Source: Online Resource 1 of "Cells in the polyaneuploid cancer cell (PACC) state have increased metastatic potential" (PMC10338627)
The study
The authors treat the human prostate cancer line PC3 (PC3-luc) with cisplatin for 72 h to obtain enlarged, non-dividing cells with extra DNA (the "PACC state"), and compare their movement, stiffness and vimentin content with those of untreated parental cells.

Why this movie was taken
It shows the untreated parental (non-PACC) cells, the comparison group for single-cell tracking; a companion movie shows PACC-state cells. Cells were seeded in an Ibidi µ-Slide Chemotaxis, left to adhere overnight, and filmed, according to the text, in uniform 20% FBS medium with no gradient. It is a single panel of transmitted light, apparently phase contrast, with no fluorescent marker; 10X objective, 37 °C, 5% CO2. The caption gives one image every 30 min for 24 h; the file has about 43 frames, so the exact span is unsure. No clock or scale bar is visible in the frames supplied.

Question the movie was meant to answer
How do untreated parental cells move over about a day in uniform medium, how far do they go, and what kind of paths do they take?

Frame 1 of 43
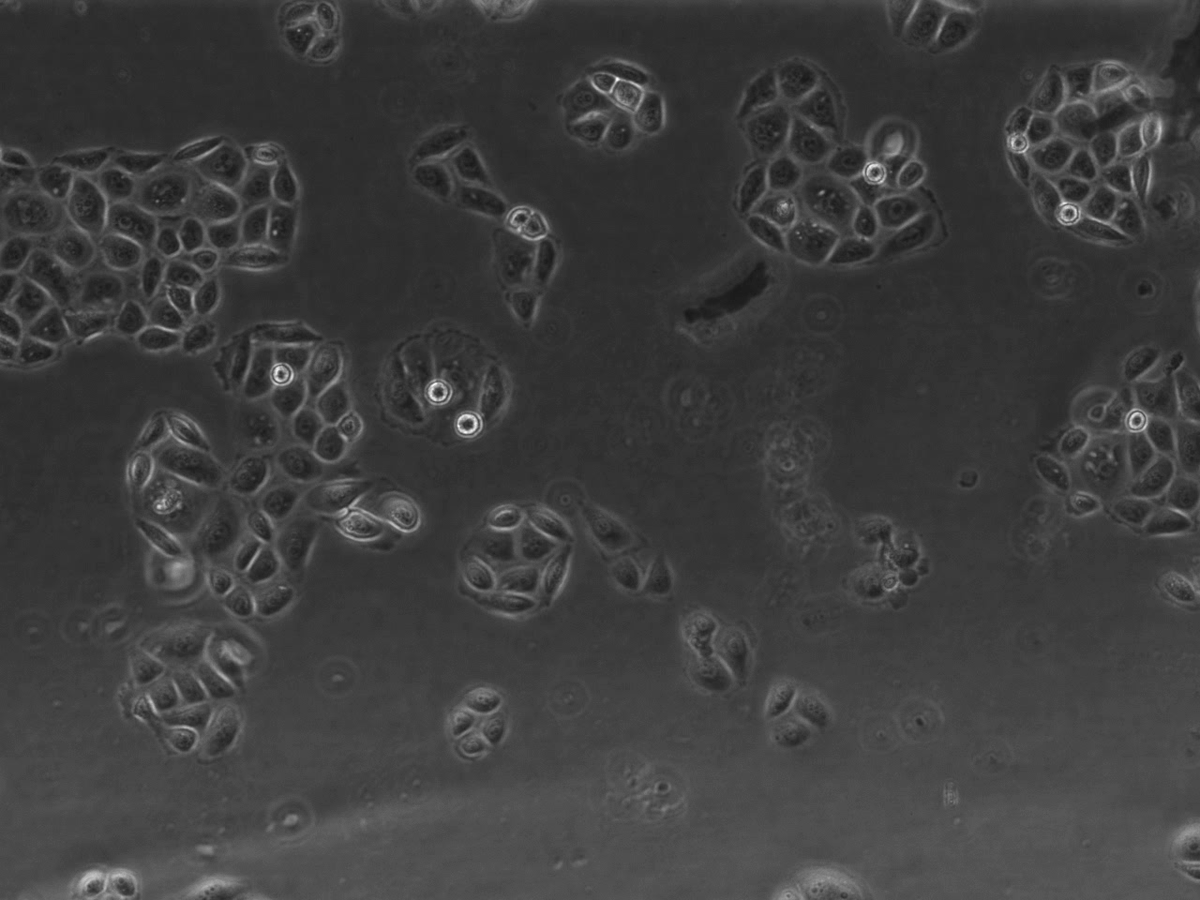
These PC3 prostate cancer cells, a line derived from a bone metastasis, start the recording as cohesive epithelial islands, so most of them will have to move against the pull of their neighbours. Within islands of a few to several dozen cells, polygonal bodies meet along continuous borders, while many rim cells lie stretched along the edge, suggesting tension around the colony. Few cells are truly alone.

A crawling cell normally pushes out an actin-driven lamellipodium, grips the substrate through integrins, and pulls its rear forward by myosin contraction. Cadherin junctions, variable among PC3 sublines, can restrain or coordinate that cycle. With uniform serum there is no gradient to steer by, so the movie probes intrinsic motility: speed, persistence and net distance, as the baseline for PACC-state cells.

The cells are adherent and spread. One small island already extends a broad, ruffled lamella around nearly its whole margin, with no obvious leading side. Several bright, round cells are probably in mitosis, although dying or loosely attached cells look similar in phase contrast. Cell size varies, and a few very large cells sit inside islands, so even this untreated population is mixed, probably including some polyploid cells. One still frame cannot show who is migrating.

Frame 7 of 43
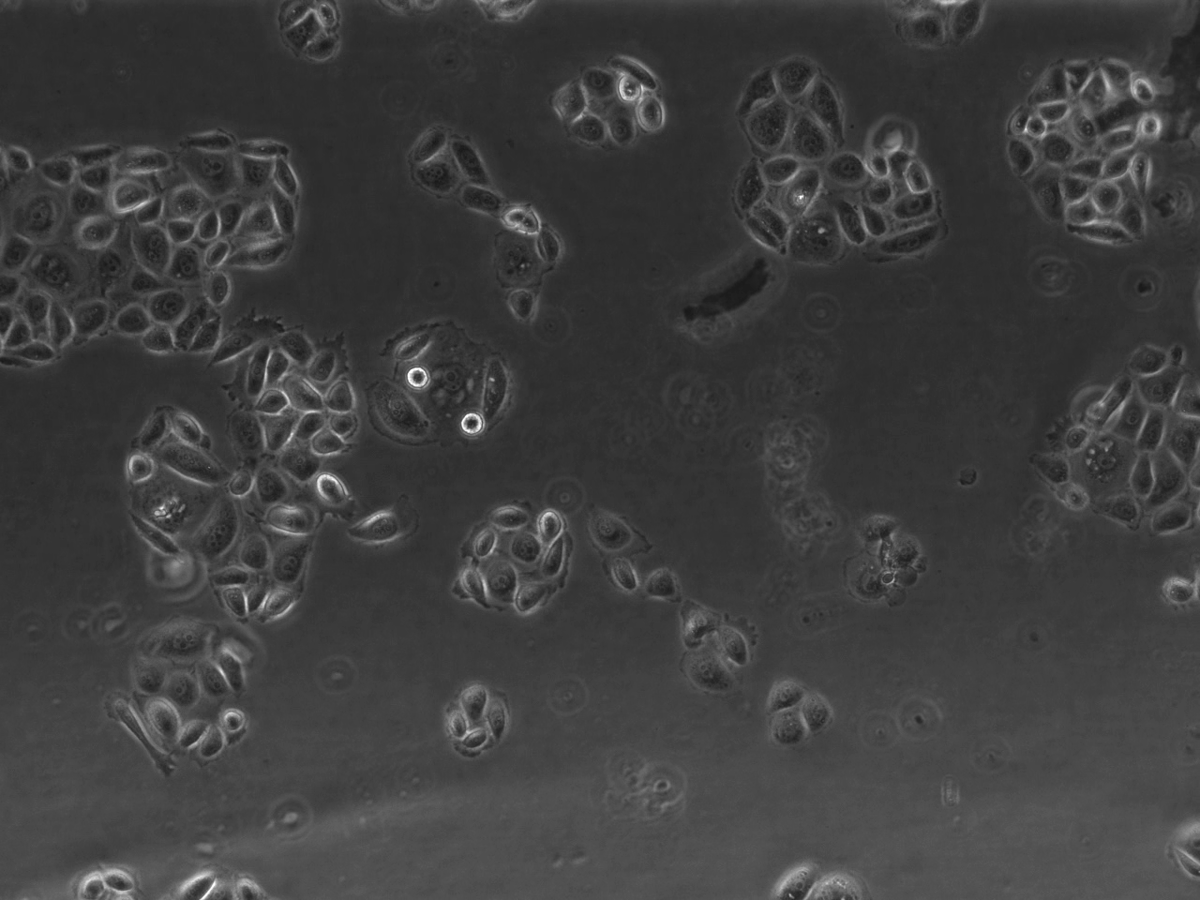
The cells are motile, but cohesion turns most of that motion into rearrangement: over roughly 3 h at the stated interval, the islands barely shift while cells inside them change shape and swap neighbours. Junctions probably have to be remodelled for each step, so local speed yields little net distance.

The clearest escape is at the rim of the large central colony. Two attached cells turn around each other, then separate; one ends beside the colony, while its partner stays outside as a nearly solitary cell with a thin lamella. This looks like competition between protrusion and adhesion. The colony's upper margin becomes jagged with ruffles and narrows the gap to the neighbouring island, and a cell on the lower island's edge stretches into a spindle.

I would revise my mitosis reading for the two round cells on the broad-lamella island: they stay round without dividing for about 3 h, longer than a typical mitosis. Their outlines stay smooth, with no blebbing or shrinkage, so loose attachment or mitotic delay fits better than death.

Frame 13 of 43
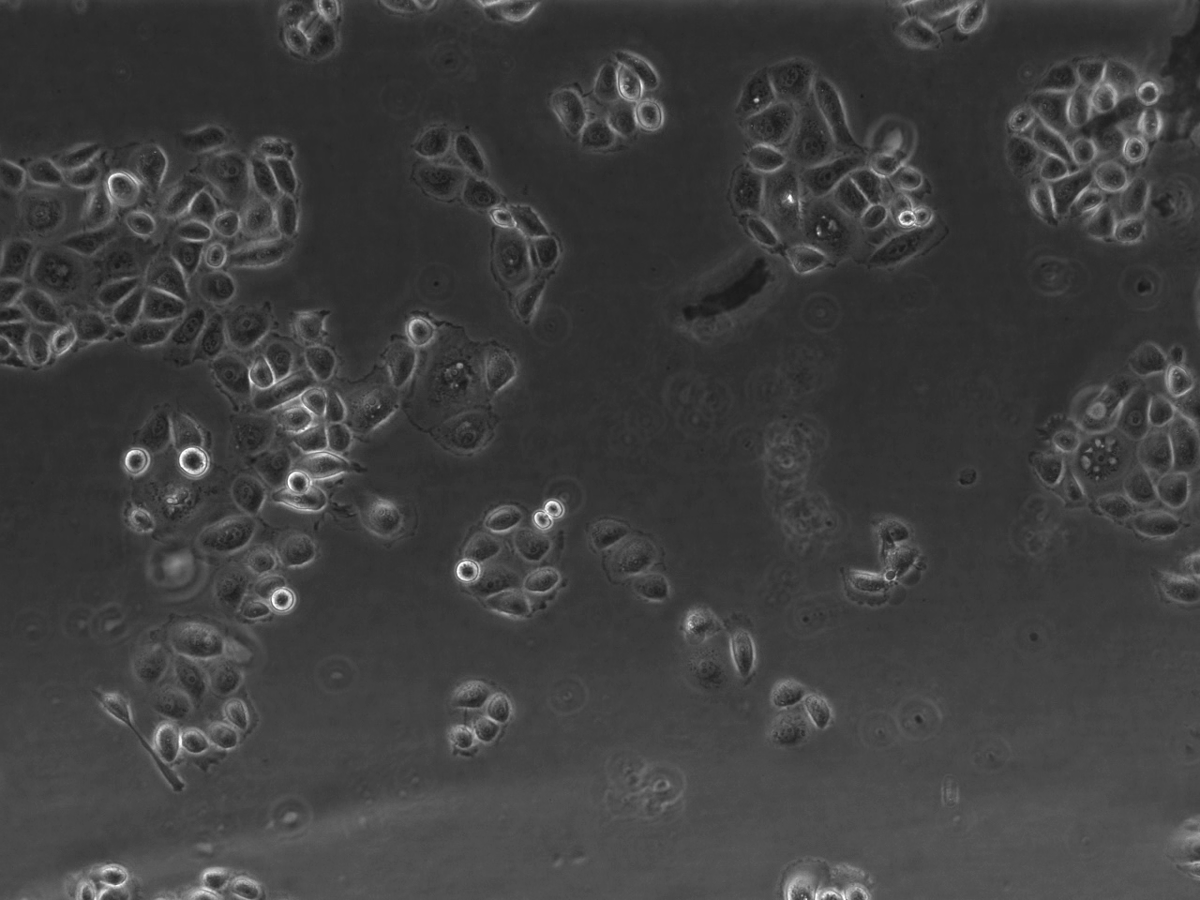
Division and migration are now running side by side, and the islands are beginning to join. In the lobed island on the upper right, an edge cell rounds up for about three frames, then splits into two daughters that stay side by side; a cell in the small round island below centre does the same. Rounding probably reflects the loss of focal adhesions and rise in cortical tension typical of mitosis, so these cells pause crawling.

The broad-lamella island sends one of its flat cells toward the central colony. It makes contact around frames 11 to 12 and then bridges the gap, probably held by new junctions. The escaping pair meets again and separates: one cell returns to the colony while the other flattens outside, at first trailing a thin tether. Local path reversals like this would give low persistence.

The two round cells of the broad-lamella island resolve without dividing: the lower one clearly respreads by frame 9 and the upper one probably does by frame 10, with no daughters seen, so temporary rounding fits best.

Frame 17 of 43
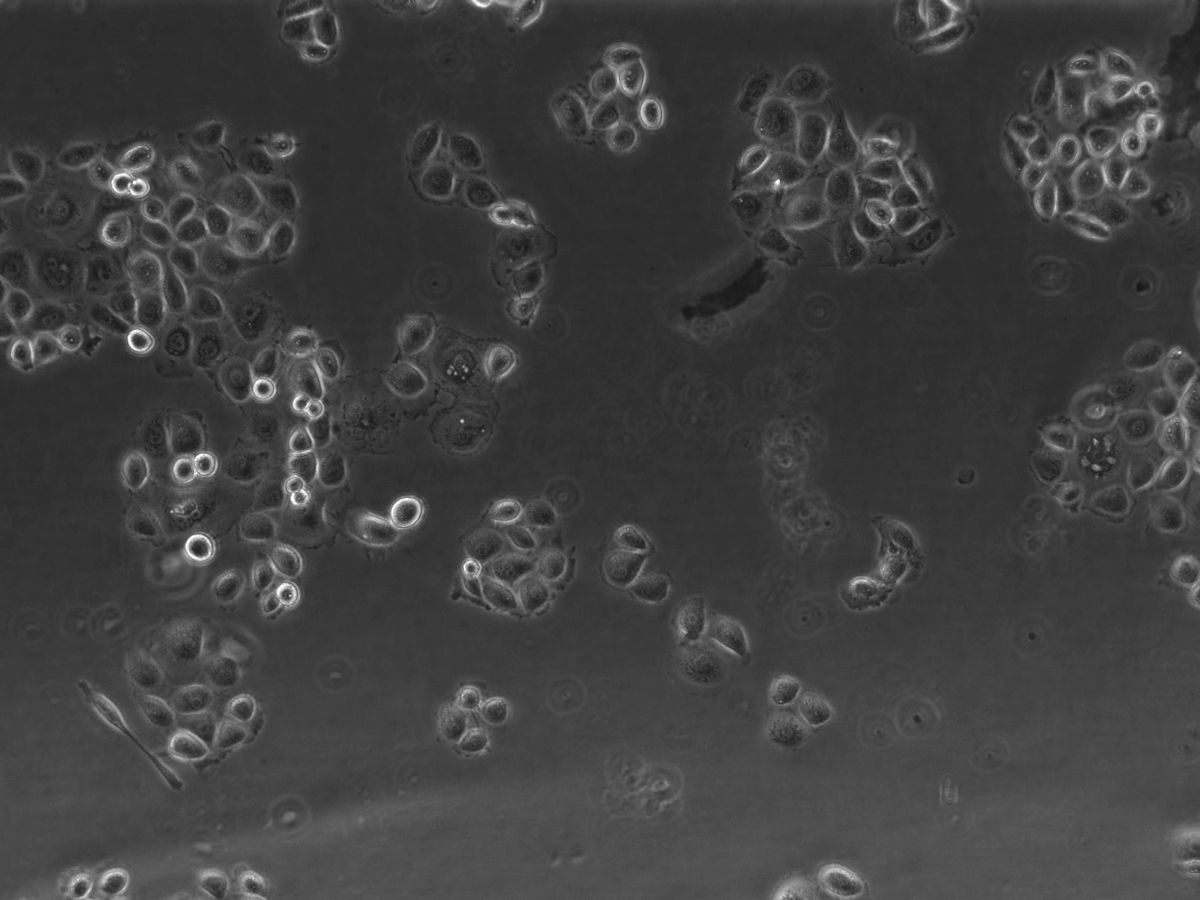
Proliferation now contributes as much to the reshaping of these islands as crawling. Over about 2 h, at least four round cells split: one on the small round island below centre, one in the group left of the central colony, one on the colony's crowded flank and one in the large upper-left sheet. Serum probably sustains this cycling. Each daughter pair stays together, so division enlarges the islands and replaces the parent's path with two new ones. In the left group, a neighbouring round cell respreads without a visible split, so rounding alone does not identify mitosis.

The outside cell first pulls itself compact. At least one colony cell then meets it, and the two end as an attached pair clear of the colony, one now brightly rounded. Identities are uncertain at 30 min spacing, but contact looks transient and reversible.

The bridging cell spreads thinner and holds its position beside the colony's flank, where small cells line up in a column. The island centres barely move, again suggesting low net displacement.

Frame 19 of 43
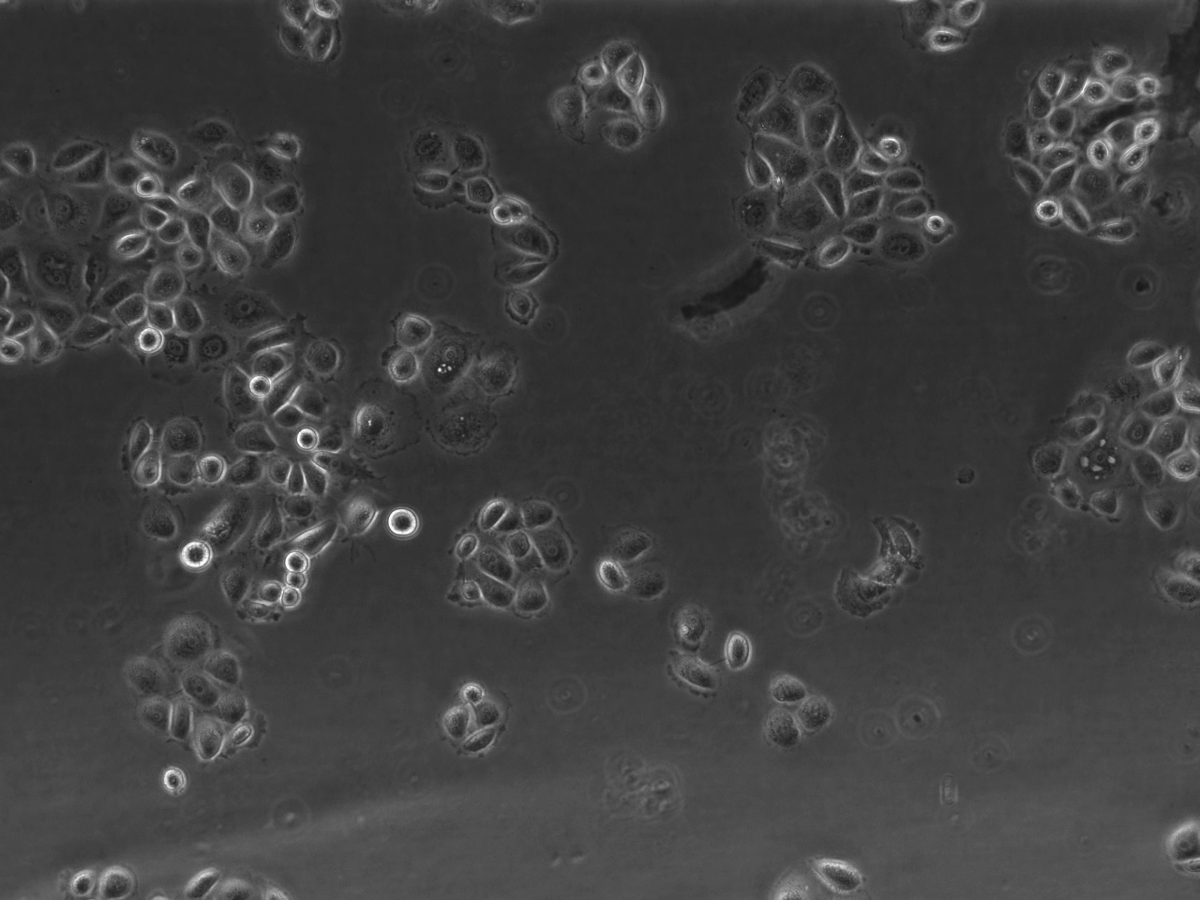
Contacts at the colony edge are being made and broken within an hour, so the escaped cells move in short, interrupted steps. The attached pair comes apart: the flatter cell moves back against the colony, trailing thin fibres that are probably retraction fibres, while its bright partner stays outside, round and undivided. In the three-cell chain beyond the trio beside the round island, one cell pulls away from its two flat neighbours and compacts a short distance off, at first still joined by a thin tether; the trio itself only draws closer together.

The spindle cell beside the lower-left island shows the fastest change. Within one frame it collapses to a small round body at its far end, and it stays round. Probably one adhesion site held while the rest released under myosin tension, though mitotic rounding or death could follow.

On the colony flank, the column of small cells spreads into a radial cluster, again rearrangement rather than travel. Just below, a round cell appears to split while its neighbour rounds up, so division continues.

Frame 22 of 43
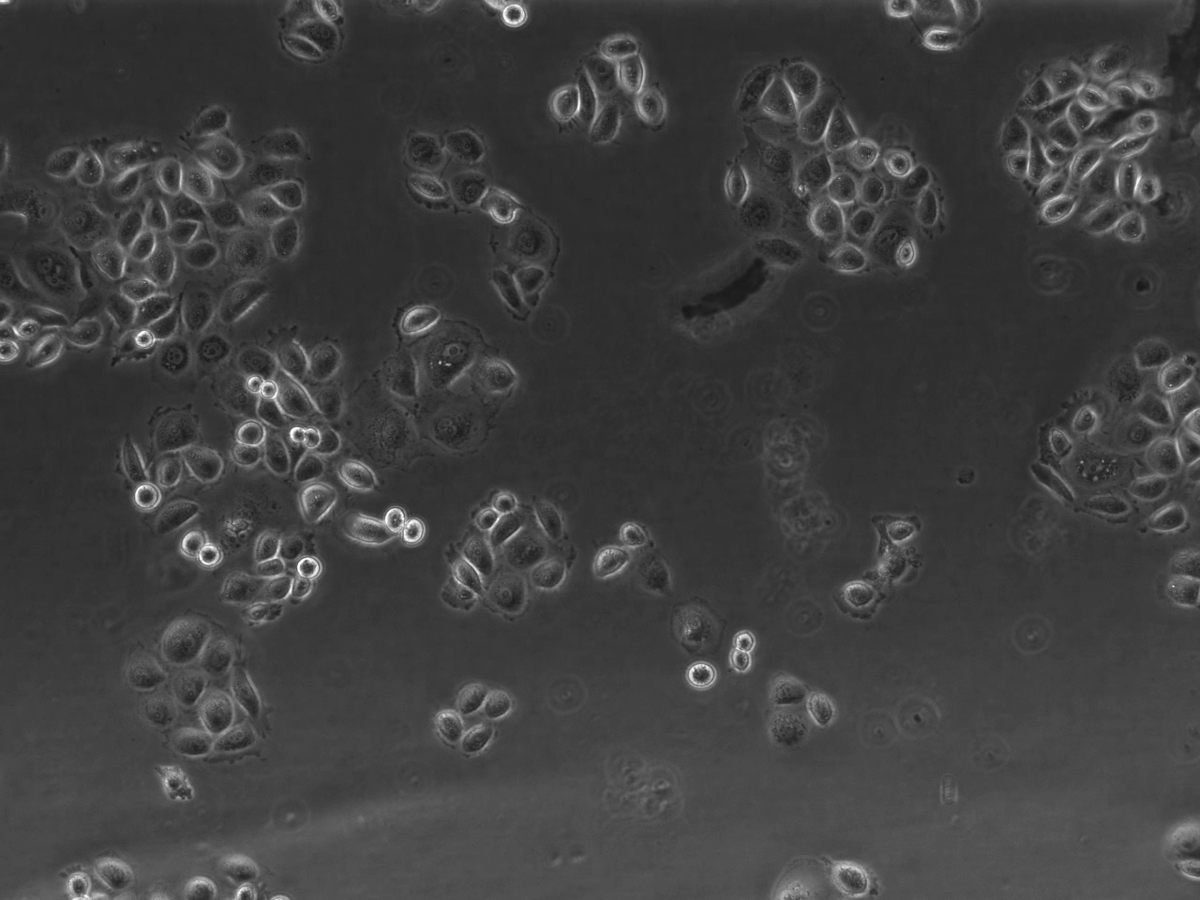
Division dominates this interval, repeatedly switching cells from crawling to a rounded, nearly stationary state. At least five round cells split within about 1.5 h, including one on the colony's lower left flank, two inside the colony, and the cell that had detached from the three-cell chain beyond the trio. Below that cell, a flattened neighbour rounds up within one frame, probably entering mitosis.

The bright cell outside the colony also divides, so its long rounding was mitotic and not failed adhesion. It stays almost in place while round, as expected when cortical tension rises and substrate grip weakens. Its flatter partner reverses again: it leaves the colony edge, meets the round cell and elongates against it until the split. Contact with a sibling or neighbour thus seems to redirect crawling, giving back-and-forth paths.

The bridging cell flattens very thinly beside the broad-lamella island, spreading more than travelling. The collapsed spindle cell turns ragged, so respreading or early death are both possible.

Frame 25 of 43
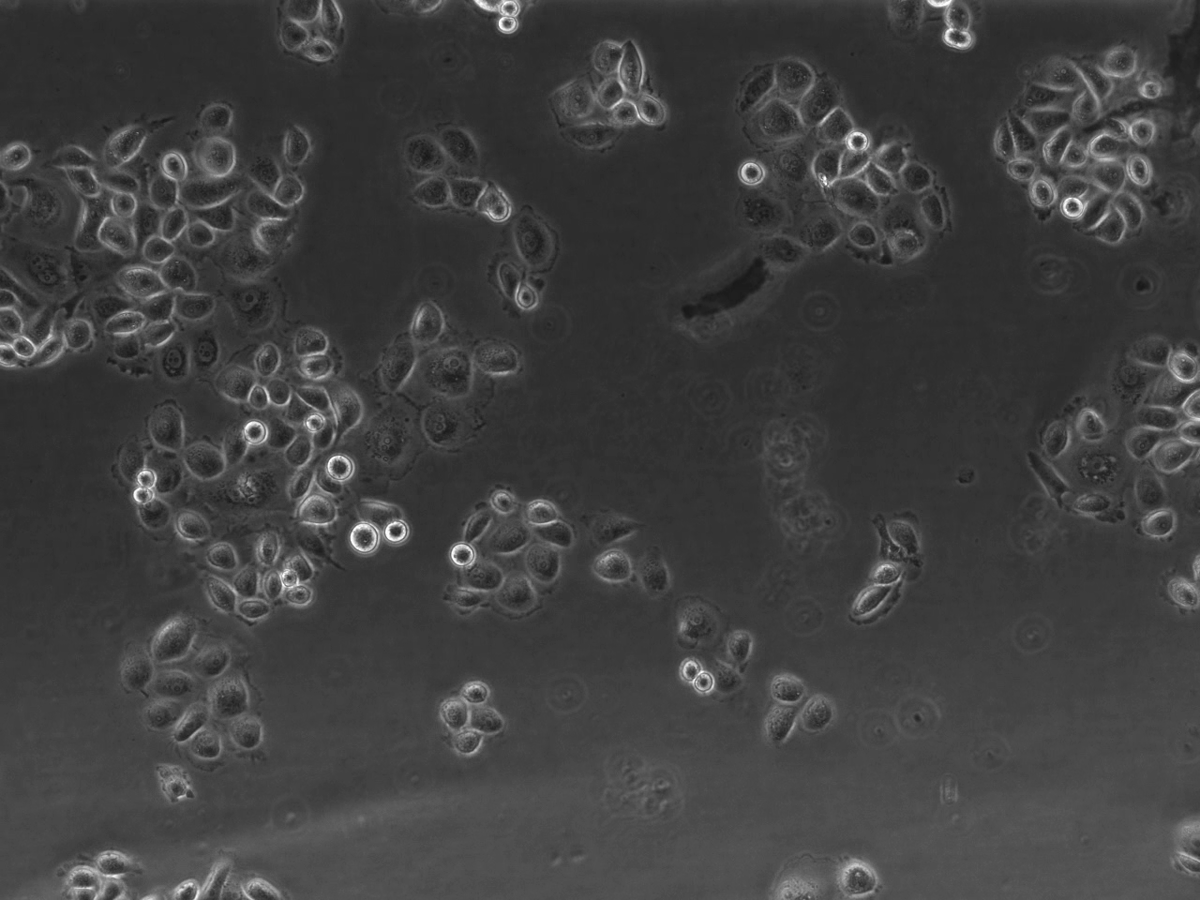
Cells here alternate between gripping and letting go of the substrate as they divide, so their paths come in segments broken by mitosis. The cell below the isolated flattened neighbour, rounded at frame 22, splits by frame 24, confirming that it was mitotic. Others split too, including one on the colony's lower rim and the round cell at the left group's outer edge. Recovery can be quick: the nearby pair, still bright at frame 22, flattens within one frame, probably as new focal adhesions form and cortical tension falls. One cell inside the colony stays round and undivided throughout, perhaps delayed in mitosis.

Outside the colony, the flatter partner pulls out a long, thin tail, then apparently rounds up within one frame, while one daughter seems to spread beside it. Overlap makes those identities uncertain.

A large granular cell spreads between the left group and the colony, helping join them, while island centres barely travel. The collapsed spindle cell keeps changing its ragged outline in place without shrinking or breaking up, so slow respreading is as likely as death.

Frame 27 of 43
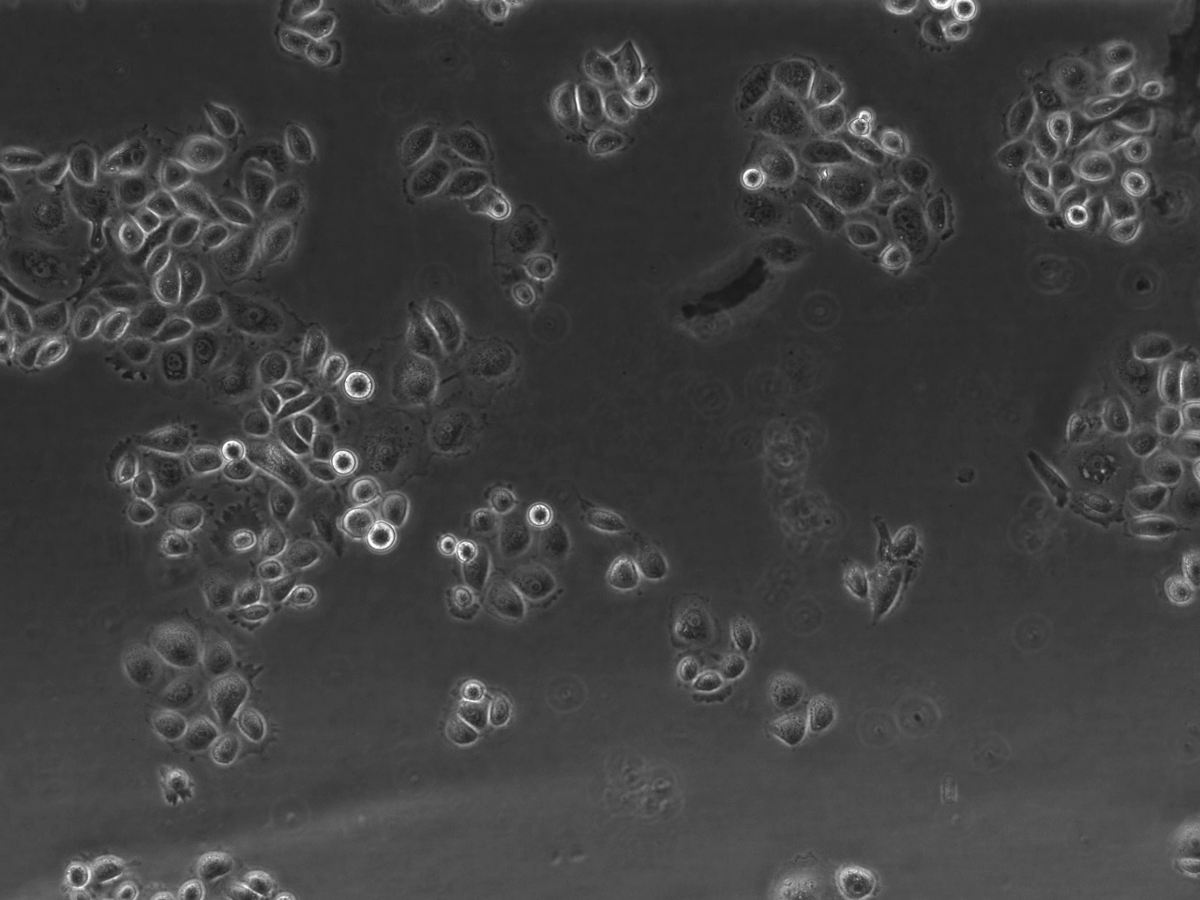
Tension inside one cell now undoes a link between islands, so joining here is reversible. The large granular cell between the left group and the colony contracts by frame 26, then elongates into the colony side by frame 27, opening a gap where it had spread. Its left-hand contacts probably failed under myosin pull; my note that it was joining the groups described only a temporary bridge.

Outside the colony, the small round daughter respreads while the larger round cell stays undivided, and a colony cell seems to move out to meet them. They end as a cluster of about four against the rim, so the escape has gained little distance.

Mitosis keeps interrupting crawling. On the round island below centre, a cell round for about 1.5 h splits while another, newly rounded, waits. In the lobed island a round cell instead pinches into two unequal bodies, perhaps an asymmetric division. A colony-rim cell rounds up progressively, and the left-edge daughters flatten. Two bright colony cells stay round without splitting, so mitotic timing probably varies. The collapsed spindle cell remains ragged.

